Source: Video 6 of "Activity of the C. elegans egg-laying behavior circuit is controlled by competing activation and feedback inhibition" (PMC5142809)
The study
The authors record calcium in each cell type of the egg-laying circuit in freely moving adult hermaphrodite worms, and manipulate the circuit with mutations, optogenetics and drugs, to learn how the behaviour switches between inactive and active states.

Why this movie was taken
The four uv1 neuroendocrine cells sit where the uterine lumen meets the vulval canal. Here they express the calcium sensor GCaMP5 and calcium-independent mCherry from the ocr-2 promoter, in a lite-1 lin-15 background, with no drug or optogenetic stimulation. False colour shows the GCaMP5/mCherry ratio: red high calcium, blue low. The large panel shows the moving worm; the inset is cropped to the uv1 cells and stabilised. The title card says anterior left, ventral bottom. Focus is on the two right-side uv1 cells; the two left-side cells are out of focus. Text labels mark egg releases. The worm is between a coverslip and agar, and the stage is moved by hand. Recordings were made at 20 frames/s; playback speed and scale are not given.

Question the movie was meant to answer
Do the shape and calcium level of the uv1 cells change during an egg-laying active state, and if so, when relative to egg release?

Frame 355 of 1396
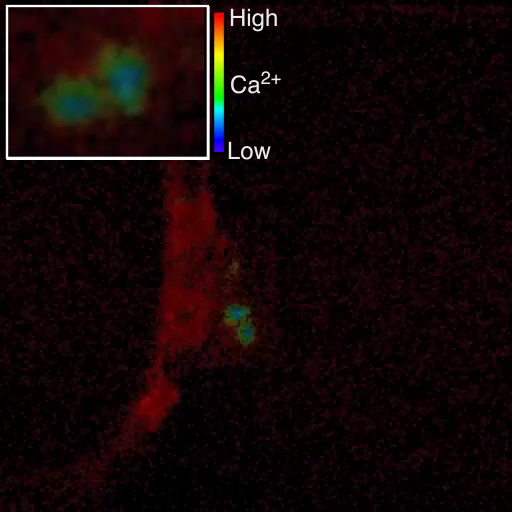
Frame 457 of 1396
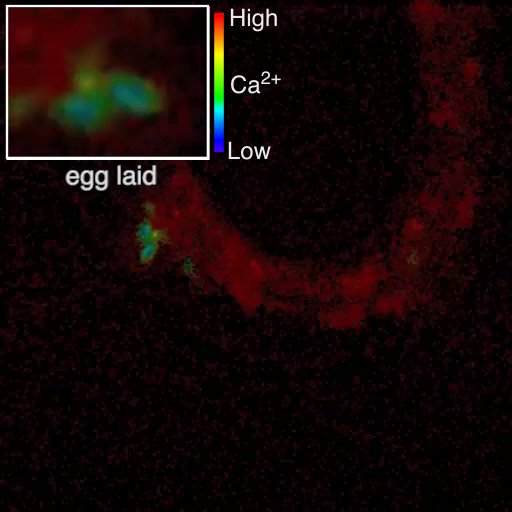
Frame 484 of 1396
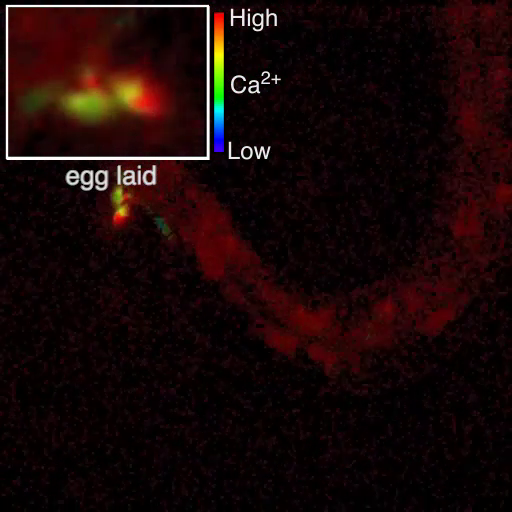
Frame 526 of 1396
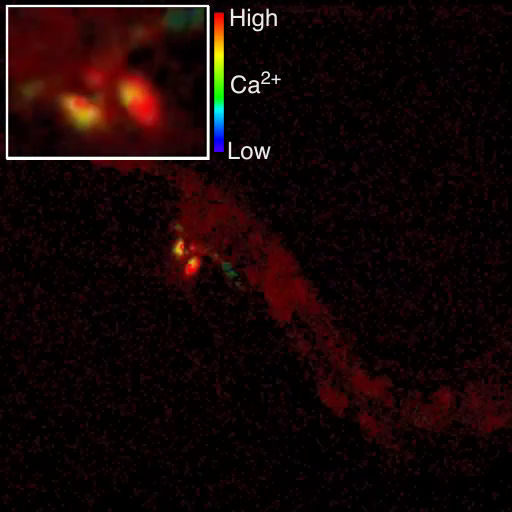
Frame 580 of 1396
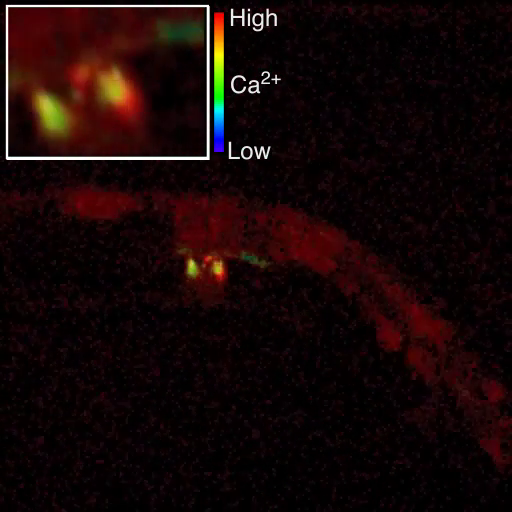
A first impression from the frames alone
Uv1 calcium is low at widest separation and rises only as the cells recoil. My notes place the widest separation at frames 445-454 with cores near rest. At frame 457 the cells are back together and still low, and by frame 474 both are mid-scale or higher. The second egg repeats the order: wide separation at low ratio, then a band at mid-scale by frame 1022. A simple 'stretch opens channels' account fits if channel, amplification and sensor delays span the gap. The same timing also fits an unloading response, in which recoil or compression is the stimulus, or a muscle- or neuron-derived signal that arrives after release. The stretch and recoil models predict different things, and the background does not separate them.

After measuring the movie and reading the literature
Egg-sensing cells light up around egg release
In both egg layings filmed in one worm, the uv1 cells beside the opening were pulled apart with their calcium still near rest, and most of the rise came as or just after they sprang back; the source paper already pictures and times this.

The test that would decide the cause, many eggs with different stretch durations or a vulva held open, cannot be run on this movie. It has two eggs in one worm, and the uv1 cells were held apart for nearly the same time in both, about 12 and 15 frames.

What is seen: as an egg passes, the two uv1 cells are pushed apart and then snap together. In 2 of 2 eggs the calcium ratio is near rest at widest separation and climbs steeply at or just after the snap. In egg 1 the pair spans 103-108 pixels at frames 445-454 with the ratio at 0.30-0.32; it closes at 457 and reaches 0.59 at 466. In egg 2 the pair spans 107-112 pixels through 1012 with the ratio at 0.31, closes at 1015-1018, and reaches 0.56 at 1021. No repeated frames or jumps fall there.

'Only as the cells recoil' holds in 1 of 2 eggs. In egg 2 the ratio passes five standard deviations at frame 1006, nine frames before recoil, mainly in the posterior cell, which is being drawn out. Thinning a resting cell to half its height in simulation gives at most +0.013, against +0.07 seen. A focus change is not excluded.

Several measurements point the other way. Egg 1, with the larger added separation, has no clear early rise. Its posterior cell was elongated at frames 439-442 without a colour change. In egg 2 spread grew only about 10% yet collapsed about 37%, with a similar peak. The one fast narrowing without an egg had no rise, but it is too dim and too near the frozen end to count.

The source paper already shows the observation. Figure 5A has separated cells at 344.55 s and rejoined cells at 344.60 s, both blue, with the peak at 348.50 s. The median trace in Figure 5E leaves baseline shortly before release, and the text places onset with or slightly before release, with the initial deformation. Figures 6 and 7 add no timing.

My inference is a stretch-started rise seen late through the sensor; an added response to release of force remains open. Worm touch neurons respond to both (PMC6692131). A 2025 paper on uv1 feedback of vulval opening could not be opened and may decide it.

Verdict: a correct but overstated observation, already published, whose two eggs cannot separate stretch from recoil.

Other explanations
(1) Recoil/compression (unloading) as the main stimulus: ~13%. For: steep phase within 3-6 frames of recoil in 2 of 2 eggs; large collapse in both. Against: pre-recoil rise in 1 of 2 eggs; population onset slightly before release. Of fast narrowings (at least 15 px in 6 frames), 2 of 3 are the eggs; the third, f1366-1372, has no rise (0.296 to 0.297), but the cells are dim, it may be segmentation noise, and the movie freezes soon after, so it barely counts. An off-response added to a stretch response remains open and is not excluded by any of this; worm touch neurons respond to both application and removal of force (PMC6692131). (2) Muscle-, neuron- or egg-derived chemical signal around release: ~15%. For: VC calcium peaks at about release (Fig. 5E), so its rise also precedes uv1 onset. Against: nothing here tests it; rise of the elongated cell first in egg 2 is more simply mechanical, but by f1015-1018 the anterior cell leads. (3) Focus or display artefact as the whole rise: ~2%; it is ratiometric, lasts >100 frames and occurs in 2 of 2 eggs. For the small pre-recoil rise alone, artefact ~30%: thinning was tested and fell short, defocus was not. Remaining ~3%: other.

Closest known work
Nearest opened: PMC5142809 (source): same order and timing in Fig. 5A and 5E. Left as new: only a frame-by-frame shape-and-ratio comparison in two eggs and the note that it cannot separate stretch from recoil. Opened: PMC5398689 repeats that deformation may trigger uv1 calcium, no recoil; PMC13345242 says it is unclear whether stretch of thin processes or pressure on the soma is sensed; PMC12633729 and PMC12714348 cite Yan 2025; PMC6692131, touch neurons answer force onset and offset, a different cell. Not opened: PMC11800740 (Yan et al. 2025, 'The C. elegans uv1 Neuroendocrine Cells Provide Mechanosensory Feedback of Vulval Opening'), refused at; by title it addresses the same stimulus and may settle it.

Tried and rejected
First two-cluster segmentation split or swapped cells in dim frames and a hue mask lost the cells in egg 2; replaced by fixed-area and per-cell core measures. Thinning as cause of the pre-recoil rise: simulated, too small. Fast narrowing without an egg as a control: one candidate, f1366-1372, too dim and too near the frozen end to count; slow narrowing near f690-720 is an unfair match and the ratio was flat at 0.34-0.35. Searches for Yan 2025 and direct reading failed; a search on stretch-release responses found nothing closer.

